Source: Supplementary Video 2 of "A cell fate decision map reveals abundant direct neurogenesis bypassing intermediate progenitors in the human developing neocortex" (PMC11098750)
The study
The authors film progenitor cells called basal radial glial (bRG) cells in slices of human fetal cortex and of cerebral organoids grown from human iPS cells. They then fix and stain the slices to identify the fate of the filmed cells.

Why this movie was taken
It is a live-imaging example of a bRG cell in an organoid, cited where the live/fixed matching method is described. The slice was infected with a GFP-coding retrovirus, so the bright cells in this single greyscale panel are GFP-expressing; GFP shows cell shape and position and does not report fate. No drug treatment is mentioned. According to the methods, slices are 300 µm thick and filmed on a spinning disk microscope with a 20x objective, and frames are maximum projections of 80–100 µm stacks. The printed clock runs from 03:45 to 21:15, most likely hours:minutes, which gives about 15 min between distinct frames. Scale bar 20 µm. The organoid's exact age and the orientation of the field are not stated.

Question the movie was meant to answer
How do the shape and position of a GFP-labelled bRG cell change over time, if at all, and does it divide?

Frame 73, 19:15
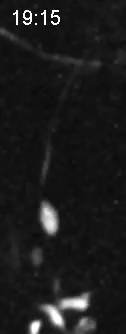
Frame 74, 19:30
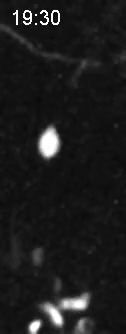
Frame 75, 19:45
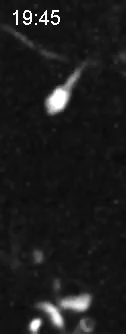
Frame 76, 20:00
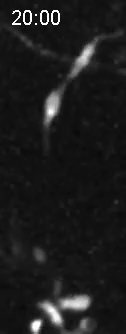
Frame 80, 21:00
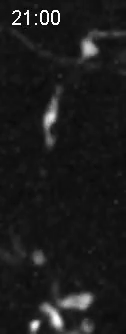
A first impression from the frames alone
Leading daughter appears to keep translocating through or straight after cytokinesis. Seen: at 19:45 there is one tapered soma. At 20:00 two spindle-shaped bodies lie about 39 µm apart, joined by a thin bridge. The rear body sits almost where the parent was, while the front one is roughly 34 µm ahead along the old process, at least as far as the whole soma moved in the previous interval (about 28 µm). Known: mitotic somal translocation is usually described as ending before cytokinesis, with daughters born side by side. Two other divisions filmed for this study first show touching daughters. Inference: the motile machinery stayed active and carried only the fibre-bearing daughter forward, or the cell divided while stretched along its fibre. This would be a form of translocation that separates sisters at birth. A single cell pushing cytoplasm forward is less likely, because the bodies stay apart and the bridge disappears.

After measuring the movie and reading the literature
Sister cells far apart within 15 minutes
One human brain stem cell in an organoid slid along its own fibre and apparently split in two, and in the first image after the split, taken at most 15 minutes later, the two daughters were already nearly 40 micrometres apart.

What cannot be tested comes first: there is no nuclear marker and no image between 19:45 and 20:00, so neither the moment of cytokinesis nor the force that separates the daughters can be established. What follows concerns one cell.

Basal radial glia jump along their fibre and then divide (mitotic somal translocation, MST). Here the soma moves 51 and then 32 µm in successive 15-min steps. At 19:45 it is one pear-shaped body with a bright lobe ahead of it on the fibre. At 20:00 there are two spindles 38.7 µm apart, joined by a thin bridge that fades by 21:00. The observation is real.

It is probably a division. The two bodies hold equal GFP (56,559 and 57,070) and sum to the parent's 112,123; a fixed threshold gives a 5% loss instead. The test is weaker than it looks, because the parent's own total had risen 42% between 19:15 and 19:30 and some pixels were saturated. The even split, the persistence of both bodies for 75 min and the loss of the bridge carry more weight.

Does translocation outlast cytokinesis? The front body appears about 33 µm ahead of the parent soma, and the combined mass still gains about 10 µm, which favours it. But the rear peak moves the other way, from 59.7 to 53.3 and then 48.7 µm on the fibre, the front body is nearly at rest by 20:15, and the combined centre then moves only 1-2 µm. This fits division along the fibre followed by fast re-spreading of both daughters at least as well.

The count limits the claim. Sisters this far apart in the first two-body frame occur in 1 of 5 timed divisions: the others give 17-20 µm (Video 15), 19 (Video 1), 18 one frame after touching (Video 11) and 13 (Video 3). Video 15 shares the pear shape and the roughly 30 µm front advance, but its rear body also moves forward. Slower separation along the process after birth is seen in Videos 1, 11 and 15. That slowness elsewhere also counts against ordinary re-spreading here.

The paper prints the sequence in Fig. 2b, labelled 15 min later than the movie, to illustrate the method; the passages and figures opened do not measure it. The nearest paper opened, PMC7467727, already allows MST to end in immediate cytokinesis, and PMC5290330 describes fibres re-expanding immediately after cytokinesis. What is left as new is one unusually large first separation. Imaging every 1-2 min with a chromatin marker would decide its cause.

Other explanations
(1) The MST motor stays active through cytokinesis and carries the fibre-bearing daughter forward (the first reader's idea), about 15%. FOR: front body about 33 µm ahead on the old fibre; the combined mass gains 10 µm; other daughters separate more slowly. AGAINST: motion is nearly over by 20:15; the rear body moves backwards; 0 of 4 other timed divisions show it at this size. Undecidable at 15-min sampling. (2) Division at or before 19:45, the lobe already being one daughter, about 5%. FOR: the lobe was forming. AGAINST: no neck; only about a fifth of signal lies beyond 72 µm on the fibre (cumulative 0.79), not half. (3) One cell pushing cytoplasm forward, about 3%. AGAINST: 0.50 split, both bodies persist for 75 min, bridge lost. Not excluded without a nuclear marker. (4) A second cell arriving from another depth, or a splice, about 2%. AGAINST: summed GFP within 1-5% across the step (weakened by the parent's earlier 42% rise), the parent's signal halves as the second body appears, neighbours are continuous, Fig. 2b shows the same sequence.

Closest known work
PMC11098750 (source, opened in passages): same cell in Fig. 2b; separation not measured. PMC7467727 (opened in passages), the nearest: oRG 'jump and divide', MST ending 'either in immediate cytokinesis or in a prolonged, rounded state', jump distance measured. Same: translocation then immediate division. Differs: no sister separation at birth in the passages read. PMC5290330 (opened in passages): in RG, cytoplasm streams from the process to the soma, the fibre stays with one daughter and 're-expands' immediately following cytokinesis. Same: fast re-spreading into the fibre. Differs: apical RG, no sister distance read. PMC6710321 (review, opened in passages): MST just before cytokinesis, upper cell keeps the basal process, myosin II/ROCK. PMC7112955 (abstract only): LIS1 and daughter separation; a lead. Hansen 2010 and Ostrem 2014, the original MST papers, did not come up in search and were not read. Left as new: only the number, sisters 38.7 µm apart in the first frame after division, in one cell.

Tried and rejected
Drift or splice: neighbours fixed, no skipped clock step. Second cell or cytoplasmic bleb: unlikely from the equal halves and GFP sum, but the sum test is weak because the parent's total rose 42% in an earlier interval. My first front-fraction printout (0.20) split the profile at a dip inside the front body; redone with a spatial mask at the bridge (0.50). The automatic peak finder in a check is unreliable for Video 3 after 27:00 and Video 15 after 02:45, so only early frames checked by eye are used. The reader's contrast that other divisions first show touching daughters holds in general (13-20 µm in 4 of 4), although in Video 15 the two bodies are already distinct. Not run: no test of myosin/ROCK, chromatin or faster sampling is possible on this material.

